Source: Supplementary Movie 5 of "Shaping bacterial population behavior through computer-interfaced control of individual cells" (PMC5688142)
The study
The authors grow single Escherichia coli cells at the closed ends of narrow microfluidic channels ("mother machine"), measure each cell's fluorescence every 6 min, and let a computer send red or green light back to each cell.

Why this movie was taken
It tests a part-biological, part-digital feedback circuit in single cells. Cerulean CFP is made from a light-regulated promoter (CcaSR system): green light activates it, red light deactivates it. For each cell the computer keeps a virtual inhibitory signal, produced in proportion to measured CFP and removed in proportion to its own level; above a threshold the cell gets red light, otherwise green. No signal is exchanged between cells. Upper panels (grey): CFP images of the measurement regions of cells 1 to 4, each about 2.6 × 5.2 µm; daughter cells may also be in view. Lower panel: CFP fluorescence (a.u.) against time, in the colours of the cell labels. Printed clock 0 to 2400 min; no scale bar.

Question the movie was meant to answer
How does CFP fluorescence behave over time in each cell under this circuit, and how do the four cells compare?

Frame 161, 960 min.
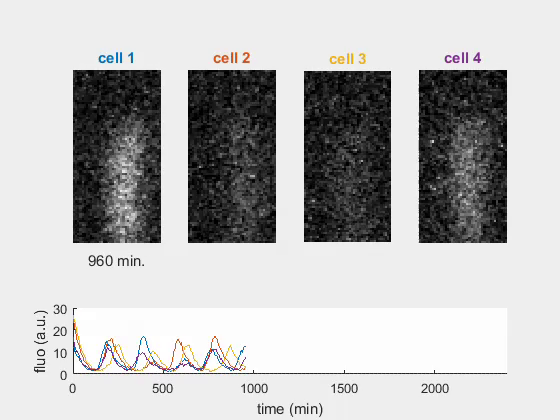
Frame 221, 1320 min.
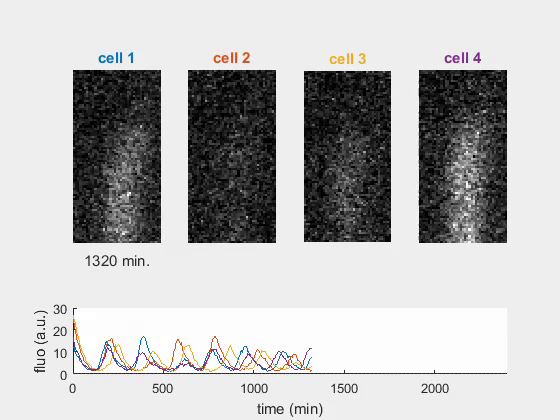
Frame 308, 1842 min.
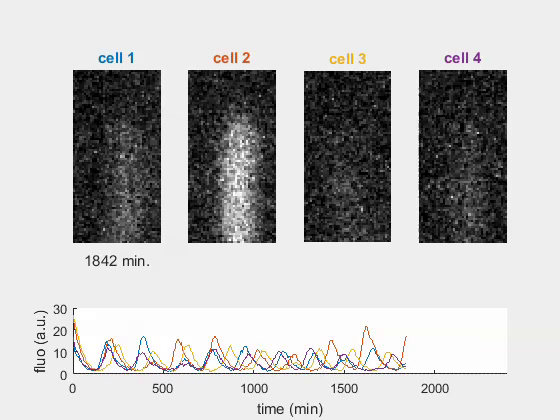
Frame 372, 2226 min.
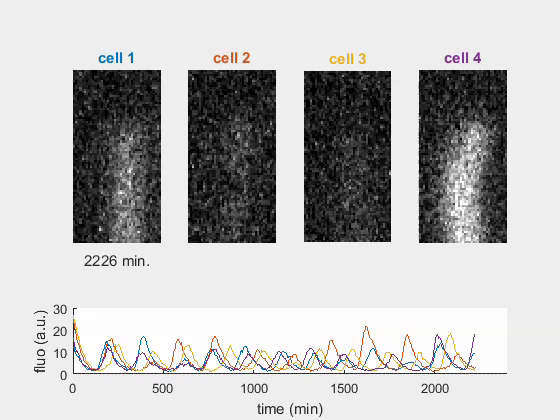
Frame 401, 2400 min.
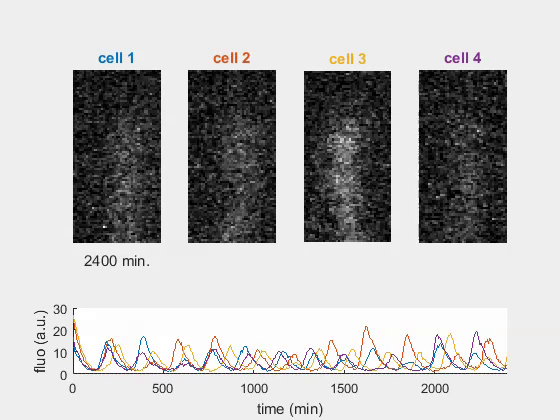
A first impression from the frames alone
Cell 2's mother stops diluting and making CFP while its neighbour pulses, and the plotted trace follows the neighbour. From about 2190 min the rod at the closed end stays equally dim to 2400 min. The adjacent body brightens from about 2256, peaks near 2290-2310 and then fades. At 2262 and 2328 min the two bodies differ sharply in CFP, and the border between them holds still for about 100 min. CFP neither halves, as it would in a growing cell, nor rises, although the neighbour's rise implies green light reached that channel. A block to division alone would still allow synthesis, so a wider metabolic arrest or death is more likely. The pulse plotted as cell 2 (about 16 a.u.) belongs to another cell, so a trace-only analysis would miss the loss of the mother.

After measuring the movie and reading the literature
A neighbour's pulse plotted as cell 2's
In the last three and a half hours the bacterium at the closed end of channel 2 keeps a nearly steady dim glow while the next cell flashes, and the curve plotted for "cell 2" follows the neighbour because the software reads the brightest pixels in a fixed box.

Two tests that the biology needs could not be run: the YFP images and the light record are not in the movie. What follows rests on CFP in one event, in 1 of 16 cells across four oscillator movies.

For about 36 hours the cell at the closed end of channel 2 behaves as the circuit intends, CFP rising and then halving in about 30 min as growth dilutes it. From about 2190 min a dim body sits at the closed end, with a dark gap toward the next cell that shifts by only about 0.1 µm until 2400 min. Its CFP is 25 grey units before 2250 min and 31 after, then flat (1.6±1.1 per 100 min). The small step, and up to 0.2 µm of possible lengthening, speak against a complete standstill, but normal growth would have given about five halvings.

The next cell rises fivefold, peaks near 2290-2310 min and falls with a half-time of about 32 min. The curve plotted for cell 2 follows it: the 97th percentile of the whole box fits during the event (r=0.967, n=18), the closed end alone does not (r=-0.055), although both fit equally well before (n=125). Methods explain why: the reading is by design that percentile in a fixed 2.6×5.2 µm box. Fig. 5c marks this pulse as the last of 11 peaks of cell 2.

The likeliest biology is growth arrest or near-arrest of the mother. The published rule, run on the calibrated trace, predicts green at 2220-2256 min, and the light box typically covers the terminal 11 µm, so the mother was probably induced too. The weak response favours shutdown or death, but living arrest, loss of the light system in an arrested cell, and autofluorescence of a dead cell remain open. The reader's observation holds; "death" is not shown.

The kind of event is known. The source says mothers may halt growth and must be invalidated, and that halted cells keep constant fluorescence; later work with the same light system also sees mothers stop growing. What remains is narrow: one marked peak in Fig. 5c comes from another cell.

A darker closed end beside a bright outer cell occurs in 4 of 16 cells, none in Movie 7. The other three look like emptied or displaced ends, and their traces were not tested, so I do not claim that their peaks are misassigned. One peak of 11 does not alter the paper's conclusion that the cells oscillate. The decisive check is YFP length and signal of each body after 2100 min.

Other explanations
1. LIVING ARREST, with or without loss of the light system. For: the 20% step at predicted green; plasmid loss is listed by the authors. Against: the response is tiny beside the neighbour's. About 0.3.
2. PLASMID OR RESPONSIVENESS LOSS IN A NORMALLY GROWING CELL. Against: it would dilute CFP in about 30 min and push its neighbour outward; neither happens. About 0.05.
3. DEAD CELL GLOWING BY AUTOFLUORESCENCE rather than retained CFP. For: steady, about twice the live trough. Nothing decisive against; not separable here. About 0.2, within the shutdown/death reading.
4. STRAY LIGHT FROM THE NEIGHBOUR. For: part of the step coincides with the neighbour's rise. Against: the body is visible before the pulse (25.5) and about 31 at 2376-2400 when the neighbour is down to 33-43, with a dark gap between. Below 0.02 as the full account.
5. LIGHT OR REGISTRATION MISSED THE CLOSED END. Against: the end stays in place and responded in earlier cycles; missing light cannot stop dilution. Not directly testable. About 0.03.
6. DISPLAY SCALING OR FOCUS. Against: both bodies share the panel; saturation is 2% of pixels or less in sampled frames. About 0.01.

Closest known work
NEAREST: PMC5688142 (source, opened). Same device and strain: halted cells keep constant fluorescence, and the reading is a box percentile. What is left: that one marked peak of 11 for cell 2 in Fig. 5c belongs to the neighbour of a near-arrested cell.
- PMC10923782 (opened, passages): same CcaSR system; a portion of mother cells stop growing over time, control worsens, ageing is suggested. It segments the mother, so the misassignment should not arise in the same way.
- PMC4836754 (opened, passages): old-pole csrA mutants stop dividing while new-pole daughters are born young; very few wild-type cells stop. Different strain and assay.
- PMC6792439 (opened, passages): E. coli ageing in the old-pole lineage in microfluidics; the abstract reports longer doubling of that lineage, not abrupt arrest.
- PMC11578582, PMC12802146: abstracts only.
- PMC2902570 was requested but is not in the collection.

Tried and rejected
- First kymograph used a wrong background strip and ran past the panel; redone in a check.
- First reading of the orange curve used a wrong time axis (r=0.43 before the event); redone with a lag check.
- "Equally dim" in the strict sense: rejected, there is a step of about 20%.
- Stray light as the full explanation: rejected, see rivals.
- Same arrest in Movies 6 and 8: rejected. Closed ends there are dark; in Movie 8 cell 2 a cell later reoccupies the end, so displacement is likelier. In Movie 5 cell 3 the end empties between 1926 and 1932 min, loss or displacement.
- No paper on bright-neighbour contamination of fixed-box closed-loop readings was found; weak evidence, open subset only.
- The call budget is used up, so box-against-trace tests for the other three split cells, and measurement of Movies 1-2, were not run.

